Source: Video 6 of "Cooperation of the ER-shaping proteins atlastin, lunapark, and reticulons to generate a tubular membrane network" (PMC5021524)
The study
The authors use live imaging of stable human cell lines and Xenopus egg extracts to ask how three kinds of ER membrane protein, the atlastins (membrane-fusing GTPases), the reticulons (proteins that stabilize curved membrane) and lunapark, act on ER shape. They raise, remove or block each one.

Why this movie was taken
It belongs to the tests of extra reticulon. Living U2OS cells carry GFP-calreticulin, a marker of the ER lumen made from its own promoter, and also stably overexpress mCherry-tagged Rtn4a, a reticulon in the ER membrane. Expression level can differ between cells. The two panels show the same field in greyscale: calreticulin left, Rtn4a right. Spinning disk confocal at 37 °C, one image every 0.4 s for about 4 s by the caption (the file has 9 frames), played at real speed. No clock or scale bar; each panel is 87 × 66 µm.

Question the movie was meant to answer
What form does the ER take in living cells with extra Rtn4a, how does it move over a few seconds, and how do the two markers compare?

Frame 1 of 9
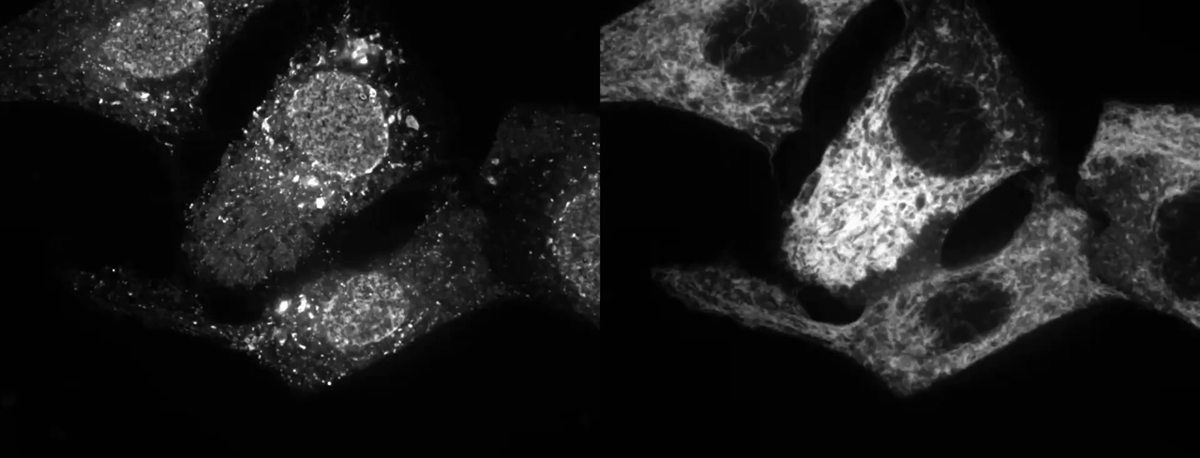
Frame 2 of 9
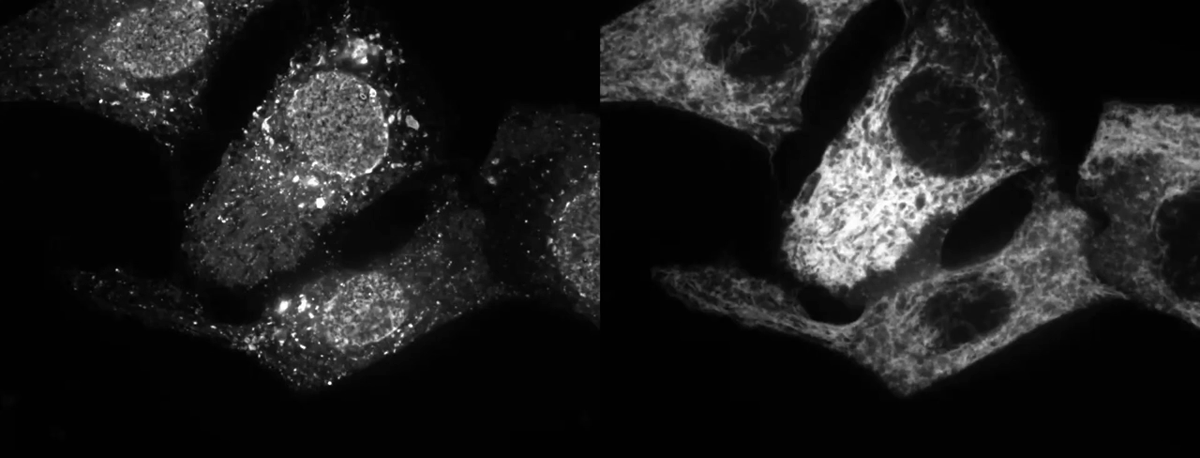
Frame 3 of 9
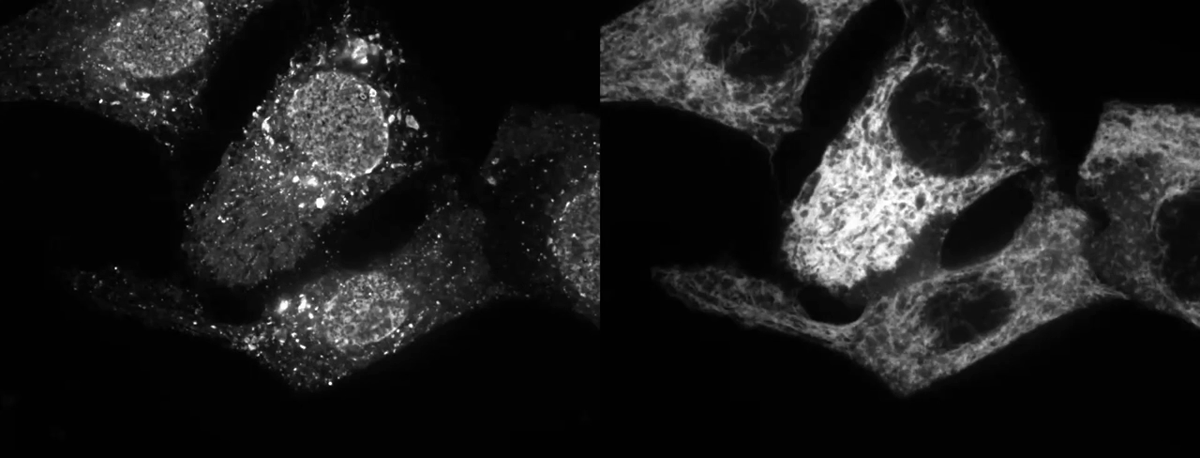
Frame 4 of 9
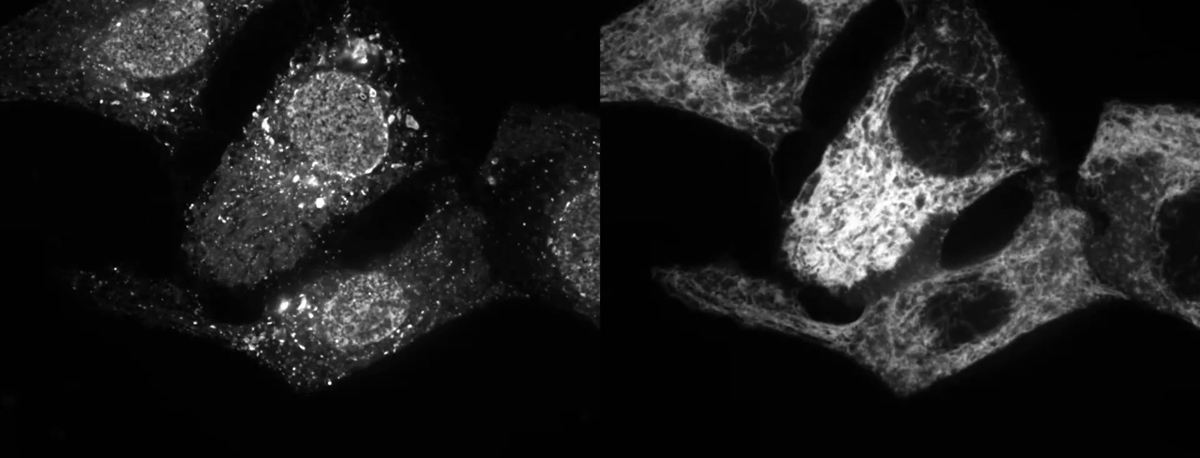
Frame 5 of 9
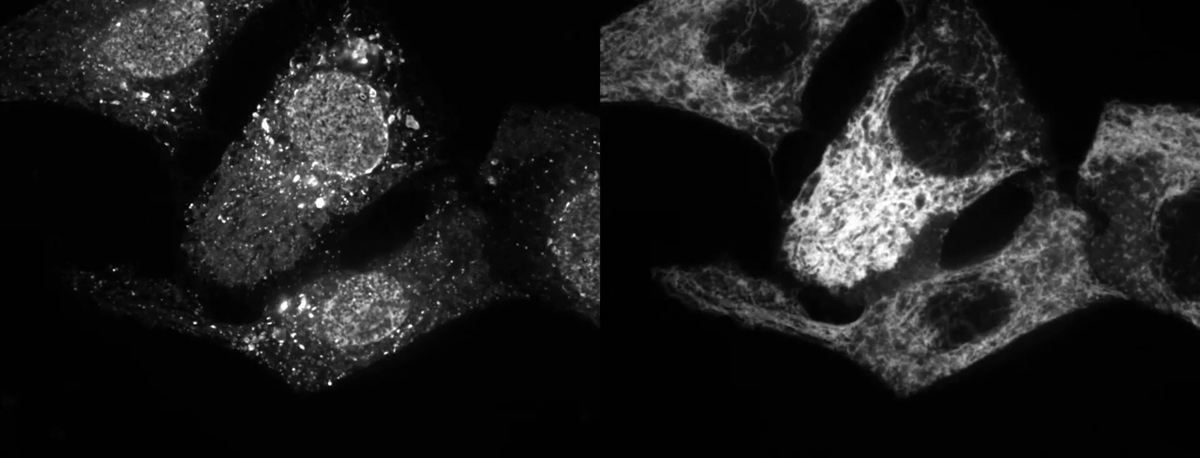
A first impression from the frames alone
Large calreticulin bodies sit in holes of the Rtn4a mesh. Seen: the larger bodies tend to coincide with local Rtn4a minima (about two thirds of surrounding brightness across eight bodies, about half in the clearest case, by the earlier measurements). Inference: these may be swollen, low-curvature ER from which Rtn4a is excluded, giving sorting of membrane protein and lumenal cargo into complementary domains. They could equally be lysosomes, autophagic structures or aggregates that the mesh surrounds. The first reading predicts a low-curvature limiting membrane carrying general ER proteins.

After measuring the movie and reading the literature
Large calreticulin bodies sit in reticulon mesh gaps
In one field of human cells making extra Rtn4a, an ER-bending protein, 15 of the 16 largest scored clumps of an ER-interior protein sit where Rtn4a is dimmer than around them, but the movie cannot tell whether they are swollen ER that excludes Rtn4a or other bodies that the mesh surrounds.

The ER is one lumen inside membranes of different curvature. Reticulons favour narrow tubules and sheet edges; lumenal calreticulin needs room. This movie shows both markers in cells with extra Rtn4a.

What cannot be tested comes first. To show that Rtn4a is sorted away from low-curvature ER, one needs a second ER membrane marker, lysosome and autophagy markers, or electron microscopy. None is here, and no other movie pairs these proteins (two opened).

The observation itself holds, in one field. Rtn4a is dimmer inside than around 15 of 16 calreticulin bodies of 20 pixels or more, and 53 of 65 smaller ones; 8 of 16 and 12 of 65 pass the 5% level individually. Ten of the 16 lie in one cell; two further cells agree (3/3, 2/2), while the single large body in the fourth does not. The dip deepens with size, from 0.87 to 0.53 against 1.02-1.10 at random positions, also after removing body brightness. The clearest gap stays at 0.36-0.41 in all nine frames. Channel shift is not the cause: the dip is deepest at zero shift and the dim networks correlate positively. Frame 9's panels are mispaired.

Several results limit this. Most small Rtn4a holes are empty, and over all holes filling is not above chance (16 of 49); only large holes are clearly enriched (3/3, 5/8, 6/17 by threshold). Small bodies in one cell show nothing. My first impression that the effect is stronger with more Rtn4a did not survive the per-cell count.

What are the bodies? Wide, lumen-rich ER is likeliest, about 55%, because the marker is lumenal, the paper infers that Rtn4a displaces calreticulin from narrow tubules, and the nuclear region has the same high-calreticulin, low-Rtn4a signature. But a micrometre-wide lumen looks like a hole for any membrane protein. I simulated this: in a sparse mesh an Rtn4a-bearing surface would have shown, in a dense one it would not. No rim was seen. Exclusion therefore remains untested; lysosome-like bodies, autofluorescence and lumenal condensates remain open.

The paper pictures a similar pattern in Figure 7C without remarking on it; its text says fragments contain both proteins. The nearest paper, PMC6742417, reports segregation of RTN4a from lumenal nanodomains along tubules; PMC6876568 reports bright lumenal puncta on reticulon excess. What remains new is modest: the size-dependent pattern in large, mostly perinuclear bodies.

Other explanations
(1) Geometric exclusion (a sub-case of swollen ER, about 35 of the 55%): the lumen-filled volume simply contains no membrane and its surface carries ordinary Rtn4a. Not excluded for a dense mesh, disfavoured for a sparse one. (2) Lysosome, autophagic body or green autofluorescent deposit surrounded by mesh (about 25%): perinuclear position and irregular shape fit; against, from established knowledge, GFP dims in acid lysosomes while mCherry survives, so delivered ER should look red-rich; non-acid bodies or autofluorescence remain. (3) Lumenal condensate or aggregate (about 15%): PMC8486381 shows large misfolded-cargo puncta in ER sheets, fewer with RTN4. (4) Chance, bleed-through or misregistration (<5%): against it checks.

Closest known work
Nearest, opened: PMC6742417: STED, overexpressed mCherry-RTN4a sits at minima of lumenal ERmoxGFP in peripheral tubules; also uses this GFP-calreticulin U2OS line. Same: lumen and Rtn4a segregate under extra Rtn4a. Left as new: only the size-dependent pattern in micrometre-scale, mostly perinuclear bodies. PMC6876568 (opened): reticulon excess moves GFP-KDEL into bright perinuclear puncta and breaks lumen continuity; in COS-7 both markers are in the puncta, which differs. PMC10373298 (opened): Rtn4 density follows curvature. PMC8486381 (opened): cargo puncta enlarge in sheets, RTN4 reduces them. PMC5021519 (opened): commentary, no mention. PMC2048824 (not opened, abstract): Rtn4a at high curvature. Hu 2008, cited by the source for lumenal displacement, not found.

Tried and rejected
Chance (randomisation; shift null, 31); misregistration (25); drift (1); single-frame fluke (18); body brightness as the sole cause of the size trend (36). 'Every hole holds calreticulin': false. An Rtn4a rim: none seen, and the simulation shows that absence is decisive only in a sparse mesh (37, 38). I withdraw 'stronger in the high-Rtn4a cell': the earlier 0.65 v 0.85 (n=5 each) is not upheld by the per-cell count, where large bodies give 0.64 central and 0.63 and 0.67 in two dimmer cells. Frame order looks rotated (7, 8 before 1), so no claim on motion. Limits: one field, bodies within a cell not independent, masks swallow bodies touching nuclei.

